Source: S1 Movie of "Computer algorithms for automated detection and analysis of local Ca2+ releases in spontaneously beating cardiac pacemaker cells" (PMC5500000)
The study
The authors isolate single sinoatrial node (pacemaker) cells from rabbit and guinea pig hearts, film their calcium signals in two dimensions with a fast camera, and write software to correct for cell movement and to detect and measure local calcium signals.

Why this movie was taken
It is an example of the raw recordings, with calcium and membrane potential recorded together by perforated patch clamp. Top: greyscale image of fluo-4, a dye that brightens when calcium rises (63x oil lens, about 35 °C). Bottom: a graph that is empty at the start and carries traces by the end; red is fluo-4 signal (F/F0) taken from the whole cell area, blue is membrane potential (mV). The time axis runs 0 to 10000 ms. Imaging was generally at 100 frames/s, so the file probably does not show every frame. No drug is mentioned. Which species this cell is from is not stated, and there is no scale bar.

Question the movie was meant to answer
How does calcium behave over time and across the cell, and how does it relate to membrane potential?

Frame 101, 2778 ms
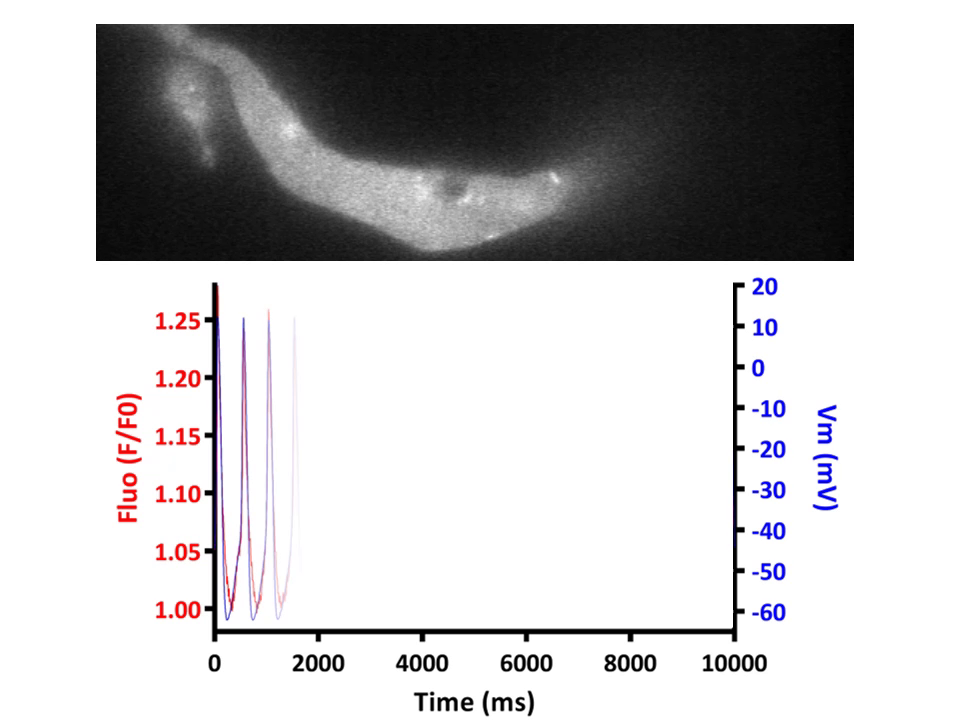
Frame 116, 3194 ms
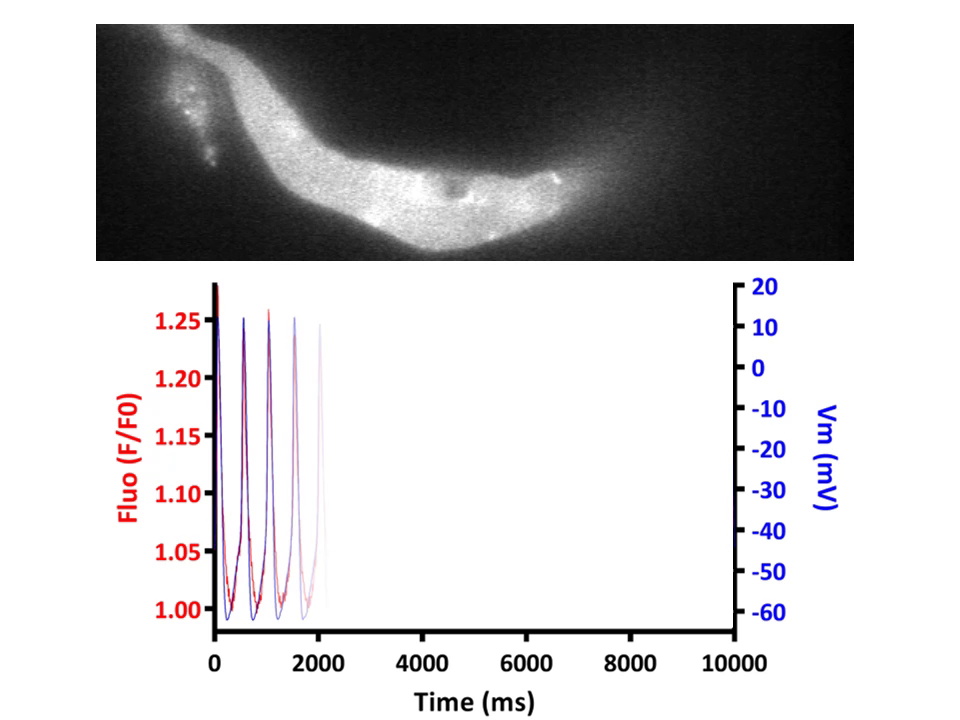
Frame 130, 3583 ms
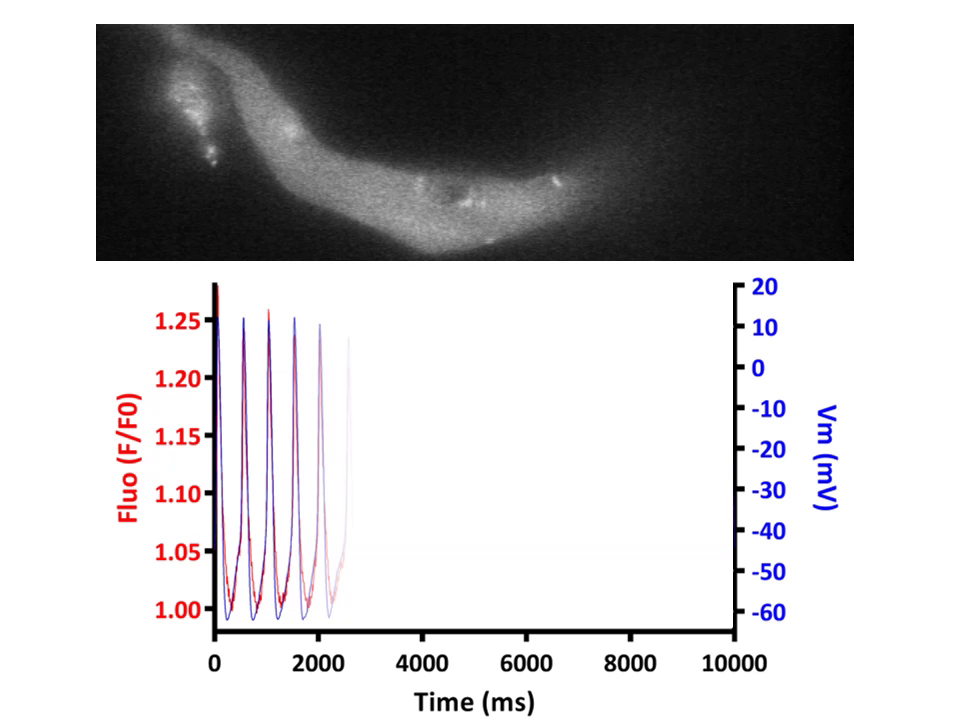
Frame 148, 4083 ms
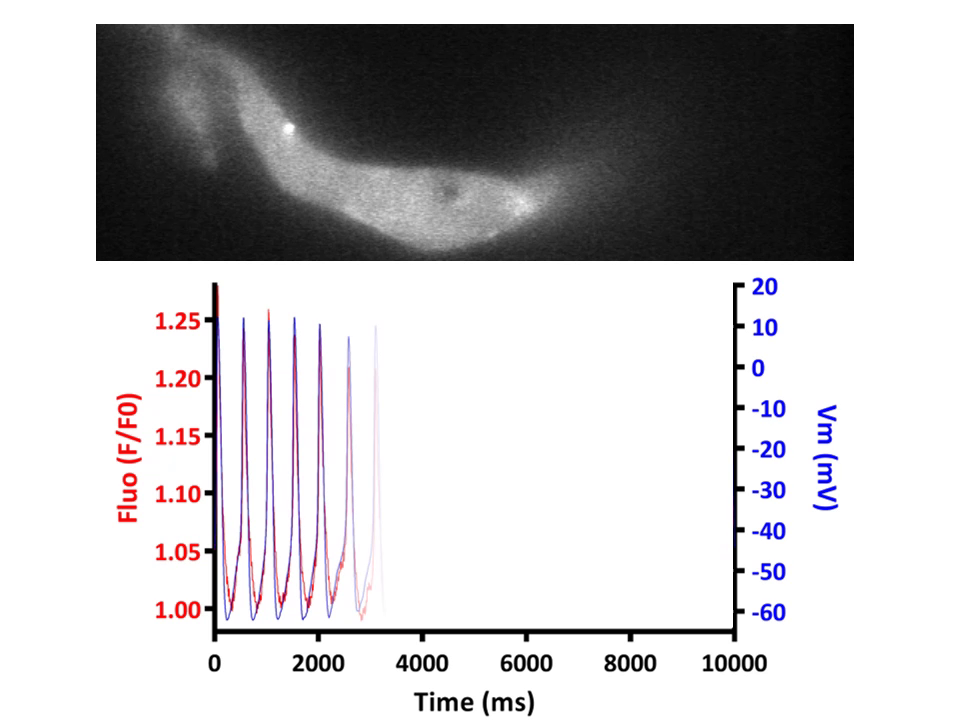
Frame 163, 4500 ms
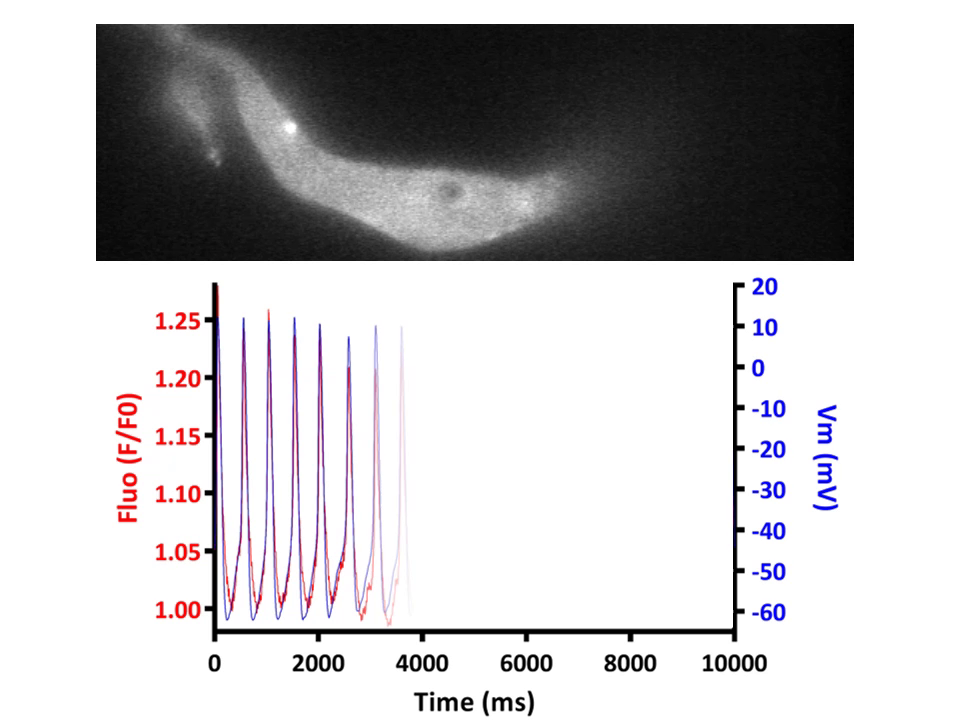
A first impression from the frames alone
Delayed beats follow a prolonged, apparently calcium-rich late diastole but are small. Frames: before the late 2580 ms beat fluo-4 climbs noisily and appears to stand above the voltage trace, with strong bend release just before the flash. The action potential then peaks at only ~+8 mV and fluo-4 at ~1.21. The 8900 ms beat is also late, with strong bend release, ~+9 mV and ~1.21. A simple calcium-clock view predicts that more diastolic release brings an earlier beat. Inference: slow depolarization may inactivate L-type channels while diastolic release partly empties the store, making the beat late and weak. Focus may affect the first fluo-4 value but not voltage or the second beat.

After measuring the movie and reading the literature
Two heartbeats that lingered near threshold were small
In one filmed heart pacemaker cell, two late beats that hesitated just below firing threshold came out small, but three other equally late beats did not, so lateness does not predict weakness, and calcium before the two small beats was not unusual for the voltage.

A sinoatrial pacemaker cell fires when its slow diastolic depolarisation reaches threshold, helped by local calcium releases that drive the sodium-calcium exchanger. The first reader saw two late beats, preceded by apparently abundant calcium, that were small.

The claim as stated fails: of the five longest cycles in this cell, two gave clearly small action potentials and three did not (+9.6, +11.0, +12.3 mV). Cycle length does not predict action potential peak over 18 beats (rho -0.18, p 0.48; permutation p 0.28). The tests of mechanism cannot be run here: store content, channel availability and upstroke velocity are not recorded, and the other movies opened carry no voltage.

The two beats themselves are real. The 2578 ms beat follows a 554 ms cycle and peaks at +7.1 mV, lowest of 19; the 8900 ms beat follows the longest cycle, 586 ms, and peaks at +8.8 mV. Their transients, 1.208 and 1.213, are among the smallest.

'Calcium-rich' is largely an effect of lingering. Mean diastolic fluorescence is highest before these two beats, but at matched voltage it is within the range of the others. Fluorescence is not above the voltage line.

What sets them apart is where they waited: 67 and 66 ms between -48 and -44 mV, against 10-38 ms in the other 16. Two late but large beats lost their time at more negative voltages. Inactivation of calcium channels during a stall near threshold would fit, but that is inference, and the correlation is weak (rho -0.42, p 0.08; -0.20 without the two beats).

Two results count against this reading. Bend release per frame is inversely related to action potential peak, more so without the two beats (rho -0.68, p 0.004), which partly favours the first reader. But it does not predict transient size (rho -0.07), it follows diastolic potential (rho 0.70), and focus changes affect it. Second, peak size is autocorrelated and follows diastolic potential, so slow drift may explain the later small beats. Focus and motion also make fluorescence around the first beat unsafe.

The source paper shows these traces only in the movie; Figures 1-5 and 7 and both tables do not address them. The nearest paper, PMC3695077, already links slow depolarisation to long cycles. What remains is a two-beat anecdote of known behaviour. A real test needs hundreds of beats, with peak regressed on dwell near threshold, diastolic potential, release and drift.

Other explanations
1. Slow drift of membrane state or patch, independent of lateness. For: AP peak autocorrelated (lag-1 rho 0.50, p 0.03); beats 8314-9910 small whether early or late; less negative MDP goes with smaller AP (rho -0.69, p 0.0015). Against: no steady trend of AP with time (rho -0.22, p 0.38); the 2578 ms beat is isolated. 30%.

2. More diastolic release empties the store, or inactivates channels through calcium (first reader). For: bend release per frame inverse to AP peak, stronger without the two beats; highest mean diastolic F before these two beats. Against: bend release does not predict fluo amplitude (rho -0.07, p 0.79), which an emptied store should lower; it tracks MDP (rho 0.70, p 0.001), so may only mark a depolarised cell; it is low per frame before the 2578 ms beat; focus changes affect it; F at matched voltage is ordinary. Store content untested. 15%.

3. Sampling or drawing of narrow peaks (about 19 ms per pixel). Against: AP peak predicts the next MDP (rho -0.73, p 0.0006; -0.70 without the two), which random clipping would not give. 5%.

4. Motion/focus: image shifts about 4 px at about frame 135 and debris blurs at frames 140-165. This makes fluo of beats 2578-3600 unsafe but cannot change voltage; the 8900 ms beat is in a steadier period. 5% as the main account.

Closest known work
NEAREST: PMC3695077 (opened): same group, simultaneous voltage and 2D calcium in single SA node cells. Slower diastolic depolarisation predicts longer cycles; long cycles have flatter voltage, less synchronised LCRs and a less pronounced late diastolic calcium rise. Same: lateness from slow depolarisation. Differs: passages read do not relate lateness to AP size. Left as new: only that 2 of 18 beats which stalled just below threshold were small.

PMC8456031 (opened): model; T-type current inactivates over time without reaching its peak when depolarisation is slow. Same kind of mechanism, not about AP overshoot.

PMC9730041 (opened): adenosine in rabbit cells hyperpolarises MDP, lengthens cycles and raises AP amplitude and upstroke velocity. Supports the MDP-amplitude link and shows late need not be small; a drug effect on means.

PMC4313592 (opened): review; L-type current carries the upstroke in central SA node cells and inactivates with voltage and calcium.

PMC4062511 (opened): guinea pig cycle variability; measures MDP, peak and take-off potential; no link of AP peak to lateness in the passages read.

PMC3923067 (opened): mouse-model cycle-length restitution; does not test the claim.

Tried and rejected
First colour reading mixed red and blue lines; replaced by unmixing. Last beat excluded from fluo statistics because of the axis line. Following the reveal of the traces frame by frame failed (it picked up the right axis). Movie-image peaks not used for transient size: about 30 ms per frame with repeated frames. Previous AP or transient vs cycle length: none (rho -0.23, 0.09). Calcium at -52 or -48 mV vs cycle length: none (rho -0.06, 0.04); calcium at -48 mV vs AP without the two beats rho +0.48, p 0.06, opposite in sign to the first reader's idea. An earlier post-hoc 0.5% chance estimate for the three longest dwells is withdrawn: it does not hold for the -48 to -44 mV dwell. Some forty correlations were run uncorrected, so isolated p values of 0.01-0.05 carry little weight, including those for bend release.

